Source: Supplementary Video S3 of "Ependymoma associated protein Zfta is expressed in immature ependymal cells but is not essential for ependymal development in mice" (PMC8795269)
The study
Ependymal cells are multiciliated cells that line the brain ventricles. The authors ask when and where Zfta is expressed, what regulates it, and whether mice carrying the Zfta tm1 allele (part of the gene replaced with lacZ) differ from controls in their ependymal cells, cilia and fluid flow.

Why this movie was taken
It is the control recording of the ependymal flow assay; a separate movie shows a Zfta tm1/tm1 mouse. A live, freshly dissected wholemount of the lateral wall of the lateral ventricle from a control mouse (elsewhere in the paper, controls are wild type or Zfta tm1/+; which one is not stated here) is viewed under a fluorescence dissection microscope. A glass micropipette filled with 2 µm fluorescent polystyrene beads is lowered onto the tissue to deposit beads on the surface; the beads are the bright tracers. Single greyscale panel: anterior is up, posterior down, dorsal right, ventral left. Recorded at 20 frames per second at room temperature; playback speed is not stated. No clock or scale bar is printed.

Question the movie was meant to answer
Do beads placed on the control ventricle wall move, and if so, in what direction and how fast?

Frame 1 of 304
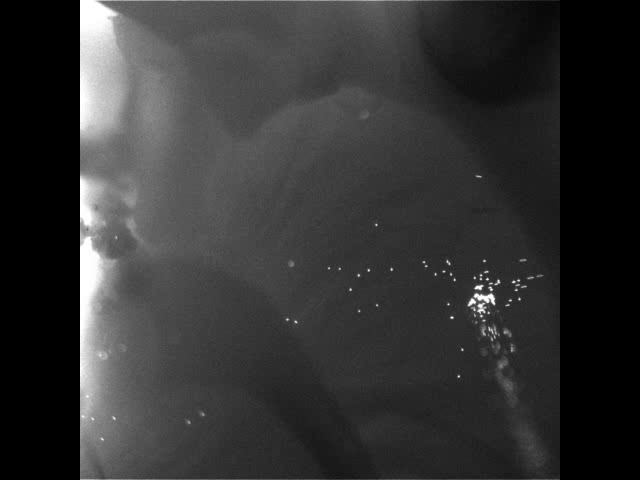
The lateral ventricle wall is a sheet of ependymal cells, each carrying a tuft of motile cilia on its fluid-facing surface. Dynein motors bend the cilia, and basal bodies anchored in a shared orientation aim their power strokes the same way, within a cell and between neighbours. In mice, cerebrospinal fluid is described as running anteriorly along the dorsal corridor, bending ventrally at the anterior horn, then heading ventro-posteriorly toward the foramen of Monro (PMC11870595). The cilia are too small to resolve here, so the 2 µm beads stand in for them: bead transport reports the net flow that the control epithelium produces, against which the Zfta tm1/tm1 wall can be compared.

Delivery has already begun. Beads crowd the pipette mouth over the dorsal-posterior wall, while the blurred column behind them is probably still inside the glass, above the focal plane. Separate beads lie ventral to the tip and farther away near the ventral-posterior margin, so this is not an empty starting surface. Several beads just dorsal to the tip, and one more anterior, appear as short streaks while many ventral beads are round, but height above or below focus could stretch them as well as movement could, so shape alone does not say which beads travel. One frame cannot give direction, or separate ciliary transport from ejection at the pipette or bulk drift.

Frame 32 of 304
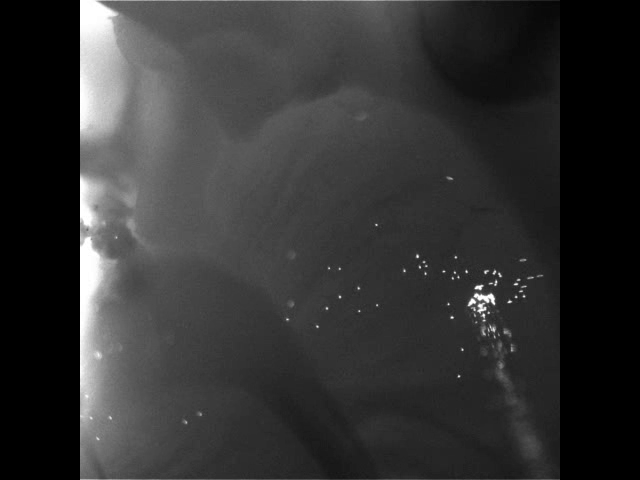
The control ependyma is probably driving sustained ventral flow. Free beads just anterior to the pipette mouth move ventrally, some slightly anteriorly, and those farther out curve ventral-posteriorly toward the fold. The leading ventral bead covers more distance than those near the mouth, whereas a jet should weaken with distance, so ejection alone is a poor explanation. A bead well anterior to the pipette also travels ventrally. Several beads along the path stay fixed, which rules out tissue drift; they are probably stuck to the surface or cilia. Immediately dorsal to the pipette, a few free beads creep dorsally or slightly anteriorly instead, so flow there is slower and aimed differently.

The posterior turn fits the ventro-posterior leg described for mouse lateral ventricles, where fluid heads toward the foramen of Monro (PMC11870595), though local recirculation against the fold could add to it. Near the fold, one bead moves anteriorly and blurs, probably lifting off the wall into different flow.

A slow shared rocking is laid over this transport: out-of-focus beads beyond the fold swing ventrally and back together while adhered beads hold still. Cilia would hardly reverse over that distance in unison, so residual pipette or bath movement is likelier.

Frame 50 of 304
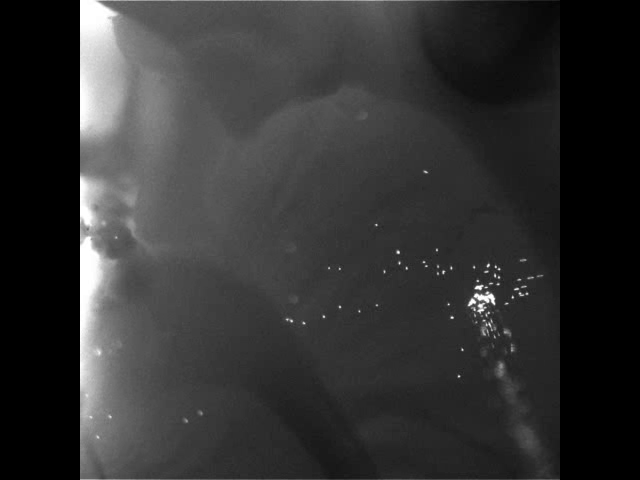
The control ependyma keeps the near-wall fluid moving along steady, curved paths, as expected if many ciliary tufts share local beat directions. Over 18 frames (0.9 s if the recording rate is preserved), free beads by the pipette and one well anterior travel ventrally, slightly anteriorly or nearly straight. The anterior bead now averages about one and a half times its earlier speed, so drive or bead height changes along its path. Beads farther ventral move somewhat faster than the group nearer the pipette, which again favours propulsion along the wall over an ejection jet. The shared rocking continues beyond the fold, with little net progress there.

The ventral-posterior stream is a bend in the route rather than its final direction. Its beads descend one behind another toward the fold, then the leading bead turns ventrally and slightly anteriorly and slows near a fixed bead. Cilia orientation may change here, or the fold may deflect the flow; unlabelled cilia leave this open. Out-of-focus beads nearby creep anteriorly and dorsally, probably in slower fluid off the wall. Beads posterior to the mouth stay put, probably adhered, so they do not indicate absent flow.

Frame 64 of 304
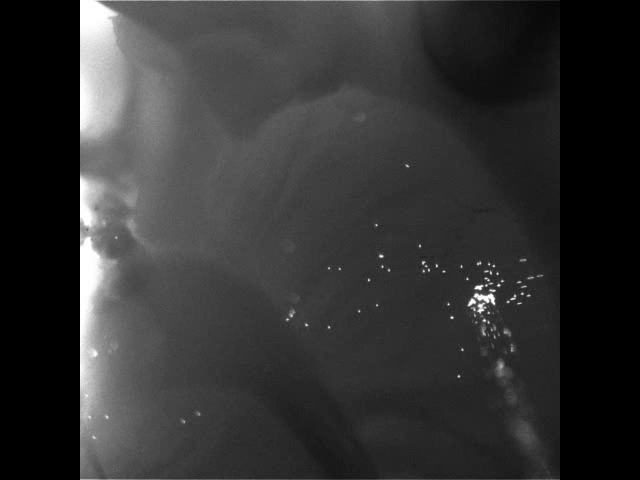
The control ependyma carries beads along the wall as far as the fold, where they apparently pass from the fast near-wall layer into slower fluid. Two beads in the descending stream reach the turn one after the other, swing anteriorly past the fixed bead, and the leader blurs, which supports the earlier guess of lift-off. A following bead on the descending limb covers over twice the leader's distance in 14 frames (0.7 s at the recorded rate). Part of the leader's motion may now be toward the objective, so its slowing could be partly apparent.

One explanation is geometry: the fold may block fluid pushed along the sheet and turn it up into recirculation. A local change in beat direction is as plausible, since in other mouse explants bead paths change direction abruptly between neighbouring domains with different ciliary orientation (PMC11870595).

Upstream, delivery continues, and free beads still travel ventrally at a similar pace, the more ventral ones bending posteriorly. Beyond the fold, beads advance at a small fraction of that speed, partly as a swing of the shared rocking, so flow there is weak, or they lie farther from beating cilia.

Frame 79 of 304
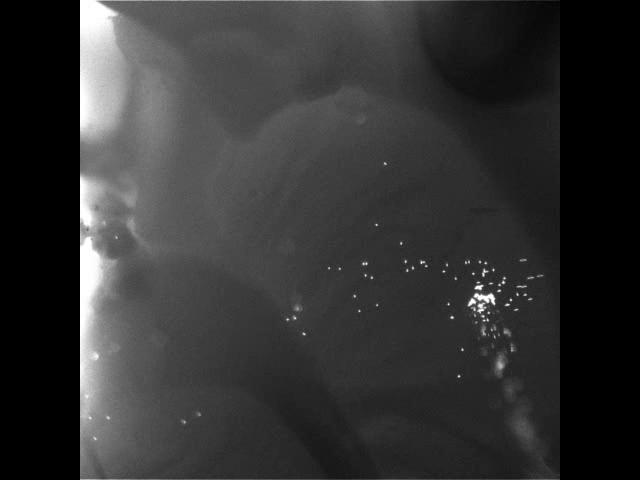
The control ependyma drives a stable flow pattern whose bends stay in place, which fits beat directions set by cell position. As earlier beads did, the next one in the stream descends, turns ventral along the fold, and covers about four times the distance of the blurred beads past the turn in 15 frames (0.75 s at the recorded rate). Upstream, another bead steers posteriorly past two adhered ones.

Near the fold, the blurred leaders now drift anteriorly and slightly dorsally, against the incoming stream's ventral motion. This reversal strengthens the recirculation reading: wall-driven fluid probably rises at the fold and returns slowly above the cilia, although lift-off is inferred only from defocus.

The isolated anterior bead keeps a steady ventral pace and outruns beads just leaving the pipette, so local ciliary propulsion remains more likely than ejection. Cilia strength, beat alignment or bead height could explain its greater speed.

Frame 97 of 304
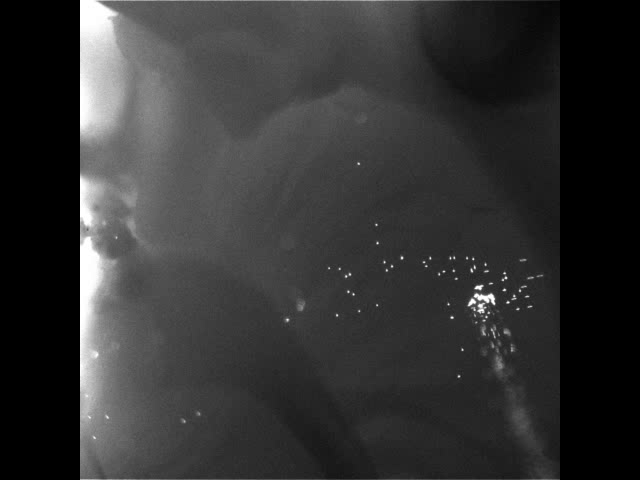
The control ependyma speeds free beads up as they leave the delivery site. In 18 frames (0.9 s at the recorded rate), beads just leaving the pipette shift ventrally by about 2.5% of the field's width, those a little farther by 3 to 4%, and those midway and in the bend by 4 to 5.5%. A fading jet should do the opposite, so ciliary tufts along the route are probably adding the push, although beads settling into a faster layer would look similar. A few beads leave the mouth dorsally first and then turn anteriorly, so direction at the source is mixed. The isolated anterior bead goes straight ventrally at about the fastest pace while beads farther posterior bend toward the fold, so the flow direction differs across the sheet, as position-dependent ciliary orientation or deflection by the fold would predict.

At the fold, a second bead repeats the leader's route, drifting anteriorly and slightly dorsally as it blurs. The next slows as it reaches the fixed bead. The shared rocking has largely faded by now, so this repeated drift supports a persistent recirculation, with rising fluid still inferred from defocus.

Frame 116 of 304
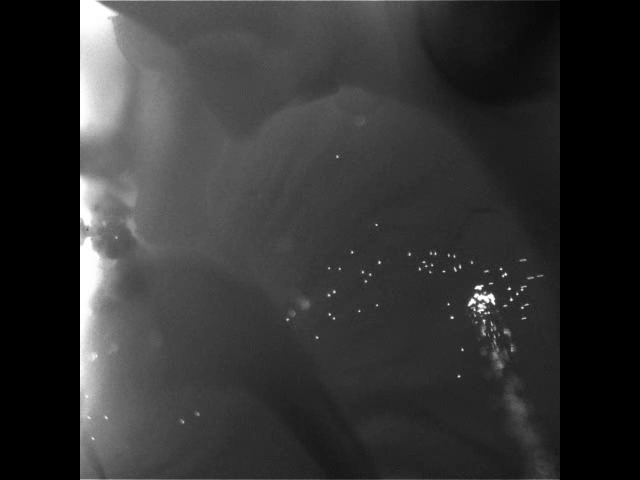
The control ependyma now shows two diverging routes, consistent with ciliary beat direction varying with position on the wall. The isolated anterior bead tilts ventrally and slightly anteriorly. A free bead well posterior to it goes ventrally but bends posteriorly into the stream descending toward the fold, the direction in which fluid is described as approaching the foramen of Monro in mouse lateral ventricles (PMC11870595). A fold deflecting the fluid could also contribute to the split.

The stream keeps accelerating. In 19 frames (0.95 s at the recorded rate), most beads near the pipette cover about 3 to 4% of the field's width, while those on the descending limb cover 5.5 to 6.5%. These now outrun the anterior bead, at about 4.5%, so that bead no longer sets the fastest pace. Free beads pass several adhered ones, so the flow is not tissue drift.

At the fold, another bead blurs and drifts anteriorly and slightly dorsally from the fixed bead, while the earlier blurred beads barely advance and defocus further. This fits continued lift-off into slow fluid.

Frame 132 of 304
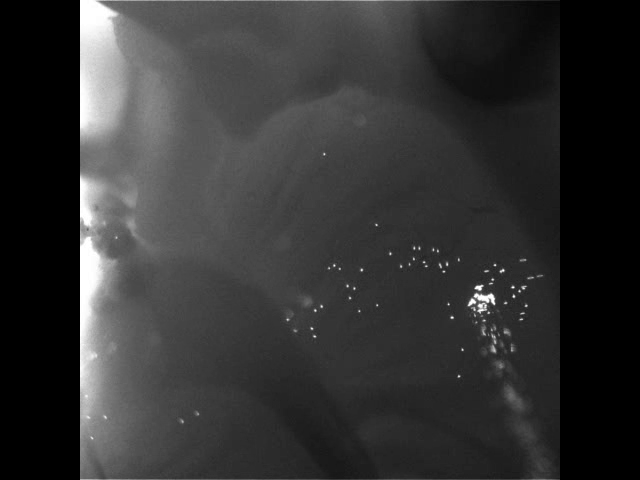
The control ependyma does not push fluid equally everywhere. The isolated anterior bead keeps its ventral, slightly anterior course but slows, covering about 2.7% of the field's width in 16 frames (0.8 s at the recorded rate), roughly two-thirds of its earlier pace. It remains in focus, so a large rise off the wall is unlikely; it may have entered a zone where cilia beat more weakly or less aligned, or where opposing currents meet.

The main stream is still fastest downstream: beads just beyond the pipette cover about 3.5 to 4% of the field's width, those descending 4 to 5.5%. One passes between two adhered beads without sticking.

At the fold, the leading in-focus bead starts fast, turns ventrally and slightly anteriorly, and loses about a third of its speed while still short of the fixed bead. Contact with that bead therefore did not cause the slowing; deflection by the fold or a change of beat direction fits better. The nearest blurred bead defocuses further with little sideways travel, supporting motion mainly away from the wall.

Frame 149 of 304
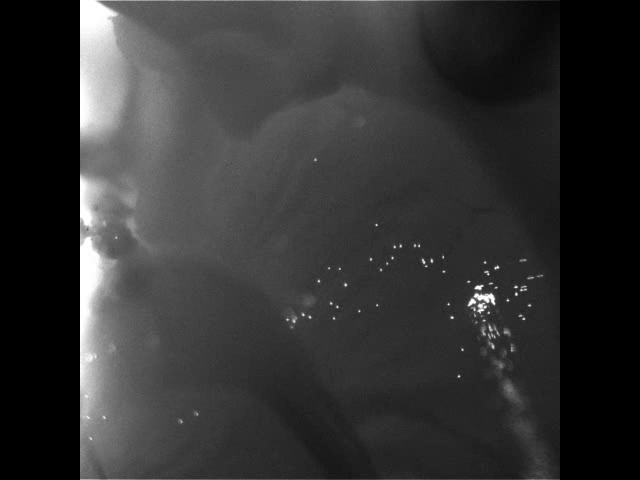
The control ependyma now appears to drive a family of nested arcs. The isolated anterior bead turns from slightly anterior to ventral-posterior and covers about 2% of the field's width in 17 frames (0.85 s at the recorded rate), slower again but still in focus. Its new course echoes the main stream's curve, so the split between the two routes was temporary rather than steadily widening. Cilia there may beat more weakly or aim differently, or recirculating fluid may be bending its path.

In the main stream, beads near the pipette travel about 3.3% of the field's width, those over the bend 4 to 4.5%, and those descending about 5%, so the downstream gain in speed persists. The next pair toward the fold turns ventrally sooner than the pair ahead and slows to about 3%. A turn before the fold itself suggests fluid backing up, or a local change in beat direction, rather than beads hitting tissue. Beads gather beside the fixed one, some blurred, consistent with continued lift-off.

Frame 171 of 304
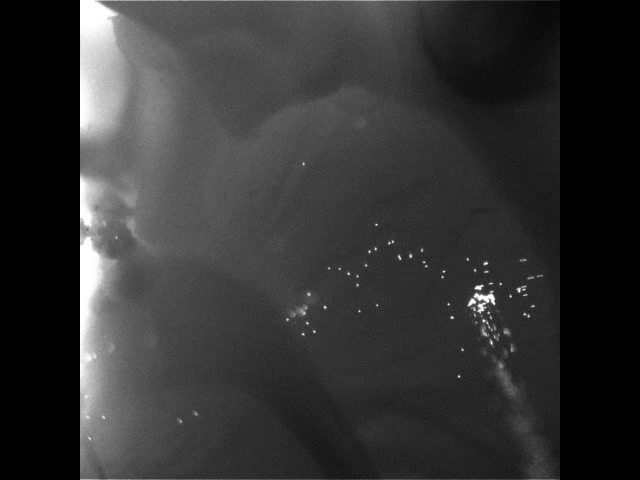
The control ependyma delivers beads to the fold along several parallel lanes, and the flow there probably works in two layers. Three in-focus beads descend farther posteriorly than the pair ahead, then turn ventrally in succession, the leading one finally bending slightly anteriorly. A bead on a more anterior lane keeps heading ventral-posteriorly but loses about half its speed while still in focus. Beside it, blurred beads string out anteriorly and dorsally from the fixed one. The shared rocking is nearly absent here, so this drift is not a by-product of it. Opposite motions in nearly the same place are best explained by wall-driven fluid below a slower return flow, although height is still inferred from defocus.

Upstream propulsion is steady: in 22 frames (1.1 s at the recorded rate), beads approaching the bend travel about 5% of the field's width, those over it 5 to 6%, and those descending 6 to 7%. The isolated anterior bead covers about 2.8% ventral-posteriorly, the same pace as before, so it is not slowing further here, as expected in a region of weaker flow.

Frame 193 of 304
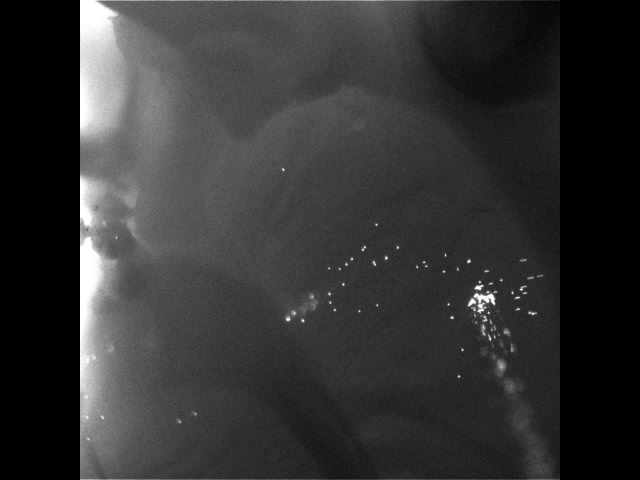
The control ependyma appears to have a local slow patch anteriorly rather than progressively weakening flow. The isolated bead regains speed, moving ventrally and slightly posteriorly about 4.5% of the field's width in 22 frames (1.1 s at the recorded rate), against 2.8% in the preceding equal interval. Stronger or better-aligned cilia probably lie beyond the patch, though a small change in bead height could act similarly.

The main route also contains a speed gradient. Beads over the bend cover about 5.5 to 6%, and those on the posterior descending lanes 7 to 8%. A neighbour on a more anterior lane covers only about 6%, letting beads behind it draw level. Just dorsal to the pipette, a few free beads circle slowly, some drifting anteriorly and others posteriorly or dorsally, so a small eddy keeps them off the main route.

By the fold, more beads crowd around the fixed one. Anterior to it, an in-focus bead stalls, then blurs while creeping dorsally, as the older blurred group drifts anteriorly and dorsally. Lift-off is therefore unlikely to depend on touching the fixed bead, which supports broader recirculation, still inferred from defocus.

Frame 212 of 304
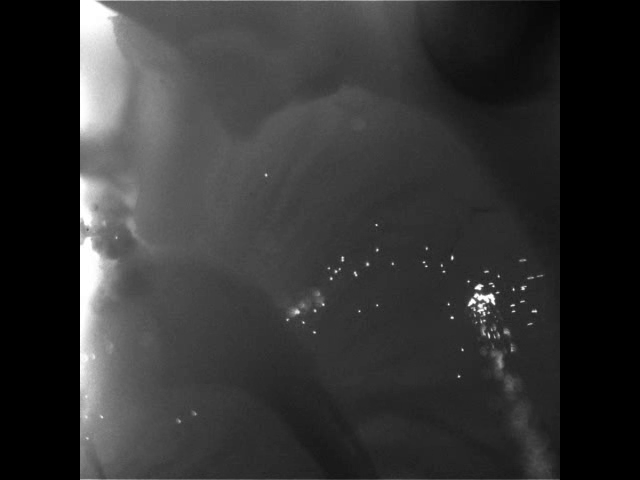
The control ependyma still feeds the fold from below while slower fluid, probably above it, carries beads away. The bright group at the fixed bead loosens as blurred beads drift anteriorly and dorsally, leaving the fixed one behind. The crowding was therefore mostly transient rather than adhesion. Two in-focus beads head ventral-posteriorly beside this blurred group, against its drift, which strengthens the two-layer reading, although height is still inferred from defocus.

Flow also differs between lanes. In 19 frames (0.95 s at the recorded rate), beads near the pipette cover about 3 to 4% of the field's width, those over the bend and down the anterior lanes about 4 to 5%, and those on posterior lanes 6 to 7%. One anterior-lane bead skirts an adhered bead without sticking, so the slower lanes need not reflect tethering; weaker or less aligned beating, or back-pressure from the fold, is more likely.

The isolated anterior bead covers about 3.8% ventrally and slightly posteriorly, keeping its recovered pace, which fits a local slow patch.

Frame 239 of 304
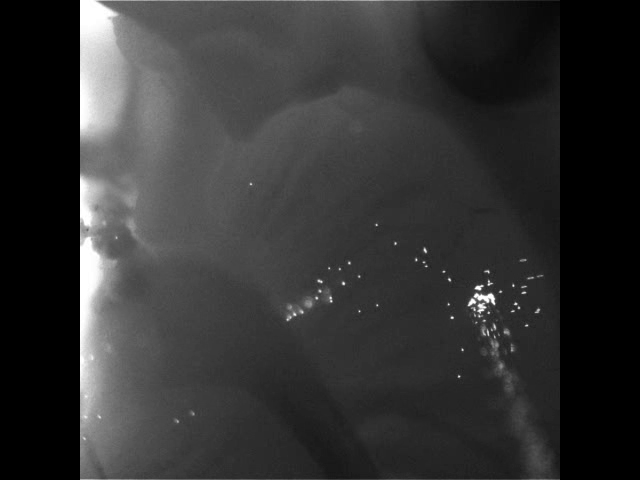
The control ependyma keeps feeding its posterior lanes into the fold, where flow slows and turns back on itself. The beads that came in farthest posteriorly first move ventrally, then slightly anteriorly, and bunch into a row dorsal to the fixed bead. The blurred beads beside them spread into larger, dimmer discs and shift anteriorly and dorsally, as expected if they keep rising in the slower return flow. A close in-focus pair descends past this haze without deflecting, again supporting two layers.

The main stream keeps its pace: in 27 frames (1.35 s at the recorded rate), beads nearer the pipette cover about 5 to 6% of the field's width, and those over the bend and descending 6 to 7.5%. Two beads on a more anterior lane cover only about 5%, so a faster doublet behind them closes in.

The isolated anterior bead slows again, to about 3.8%, and turns more posteriorly while still in focus. A single slow patch was therefore too simple; propulsion there probably varies along the path, or recirculation intrudes.

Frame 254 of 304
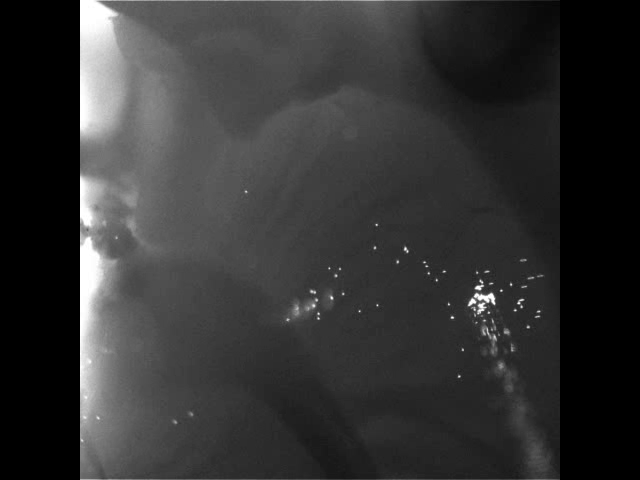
The control ependyma continues to turn near-wall transport into slower return flow at the fold. The row beside the fixed bead empties within 15 frames (0.75 s at the recorded rate): its sharp beads become a haze displaced anteriorly. The fixed bead and descending beads remain sharp, so focus drift does not explain the blur; lift-off fits better, though height is still not measured directly.

The slowdown depends on lane. Beads over the bend and the posterior descending pair travel about 4 to 4.7% of the field's width, whereas a doublet on the anterior lane covers about 2.5% and the two beads ahead of it only about 2%, still in focus. Back-pressure from fluid turning at the fold is a likely cause, though weaker local beating is possible.

The isolated anterior bead turns mostly posterior and covers about 2%, roughly its last pace. This extends its nested arc, as position-dependent beating or wider recirculation would predict. Late in the interval a brief ventral lurch runs through free beads in the main stream and beyond the fold together, the shared rocking returning, so small steps now need caution.

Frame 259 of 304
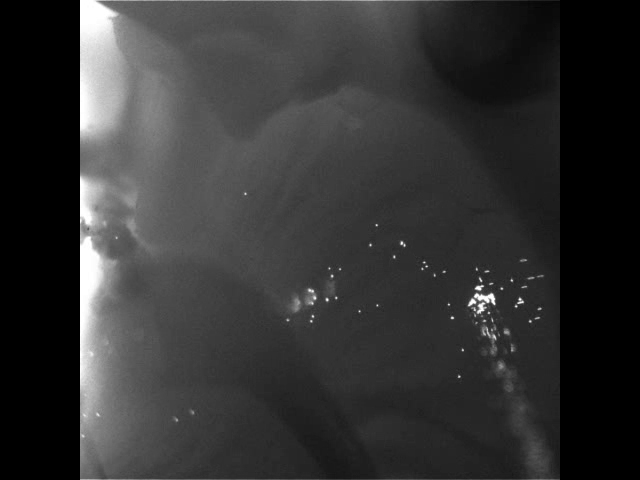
The control ependyma still drives its posterior lanes, but a whole-bath shift now colours every short step. Over 5 frames (0.25 s at the recorded rate), free beads over the bend are pushed anteriorly off their usual line, and slow beads far beyond the fold step dorsally and anteriorly at the same time, while adhered beads hold still. Cilia would not change aim across the whole wall at once, so a movement of the fluid, perhaps from the pipette, is likelier.

The anterior lane must be read against this. Its close doublet nearly stops, and the two beads ahead of it move mainly anteriorly by less than 1% of the field's width, still sharp. That step is close in size to the shared shift, so it does not show the local current reversing; stalling is the safer reading, from back-pressure or weaker local drive.

Nearby, the posterior pair still advances toward the fold, so propulsion has not failed generally. Blurred patches beside the fixed bead move anteriorly farther than the distant beads do, so some return flow may add to the shared step. The isolated anterior bead keeps creeping posteriorly near its previous pace.

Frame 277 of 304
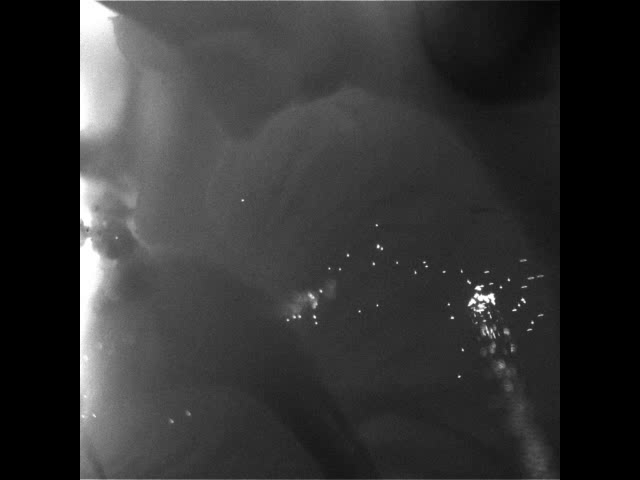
The control ependyma holds neighbouring lanes at different speeds even at the entrance to the fold. In 18 frames (0.9 s at the recorded rate), the two beads of the next posterior pair cover about 4 and 7% of the field's width; the more dorsal one overtakes along the outer side of the turn. The pair ahead heads ventrally and slightly anteriorly toward the fixed bead, slowing as it approaches. Shear beside the turning flow could explain both, as could differences in beat strength.

On the anterior lane, the stalled sharp beads soften almost in place, and their remaining bright spots lie slightly posterior, although individual identities are uncertain. Stalling followed by lift-off fits this better than a sustained standing eddy. The older haze broadens and dims, as continued rising would predict, while a sharp bead descends past it.

Upstream, propulsion is steady at about 4.5 to 5.5% over the bend, and the isolated anterior bead creeps posteriorly about 1.5%. The shared rocking grows: distant beads beyond the fold swing dorsally and then ventrally within the interval, so the smallest of these displacements are uncertain.

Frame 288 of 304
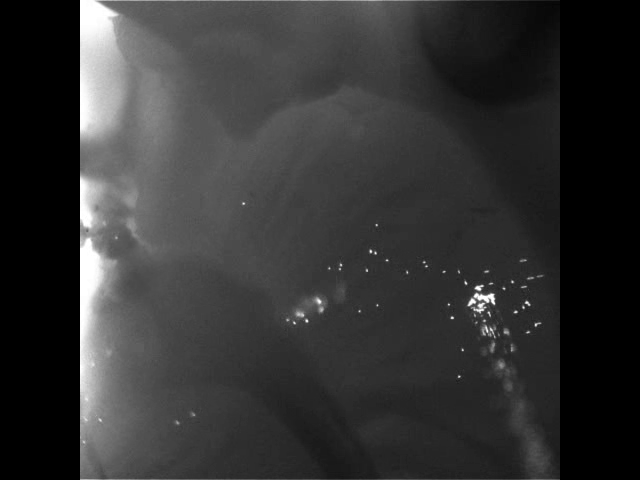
The control ependyma keeps driving wall flow, but the shared bath movement riding on it is now stronger. Free beads from the descending lanes to beyond the fold twice shift dorsally or posteriorly together and partly rebound, while adhered beads stay fixed. Cilia would hardly change over so wide an area at once, so vibration or pipette disturbance is more likely, and the haze's dorsal step here is weak evidence for return flow.

Steady differences survive. In 11 frames (0.55 s at the recorded rate), the outer bead of the posterior pair runs ventrally about 4.6% of the field's width toward the fixed bead, its partner about 2%, as shear across the turn would predict. The pair ahead stalls and blurs before reaching the fixed bead, while that bead remains sharp, supporting lift-off without contact. The next anterior-lane bead slows into the softened group, where identities merge.

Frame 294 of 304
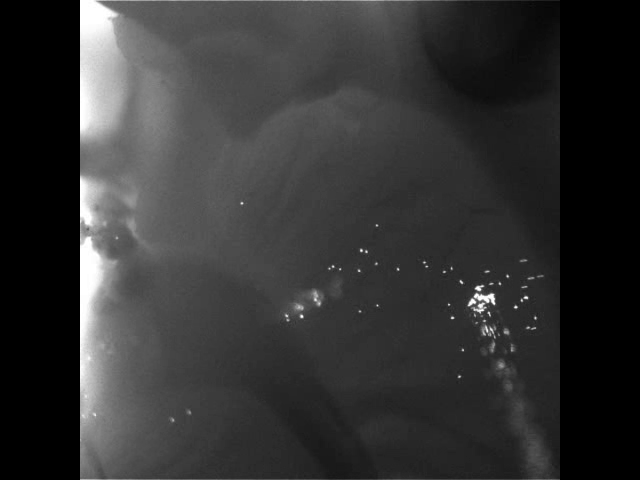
The control ependyma keeps transporting beads while the whole-bath wobble continues on top of it. Free beads from the anterior-lane doublet to those beyond the fold move ahead, stall or partly rebound, then move ahead again within 6 frames (0.3 s at the recorded rate), while adhered beads stay fixed. Cilia would not start and stop together over so wide an area, so vibration or pipette disturbance remains likelier.

Net transport survives. The doublet and a bead beside it cover about 2% of the field's width, and one bead slips between two adhered ones without sticking. At the fold, the outer bead of the posterior pair reaches the fixed bead and passes anteriorly, still sharp, covering about 2.3% against its partner's 1.5%, so shear across the turn persists and lift-off is not immediate there.

The softened beads and haze shift anteriorly by just over 1%, partly in a final shared jump, so this step alone is weak evidence for return flow.

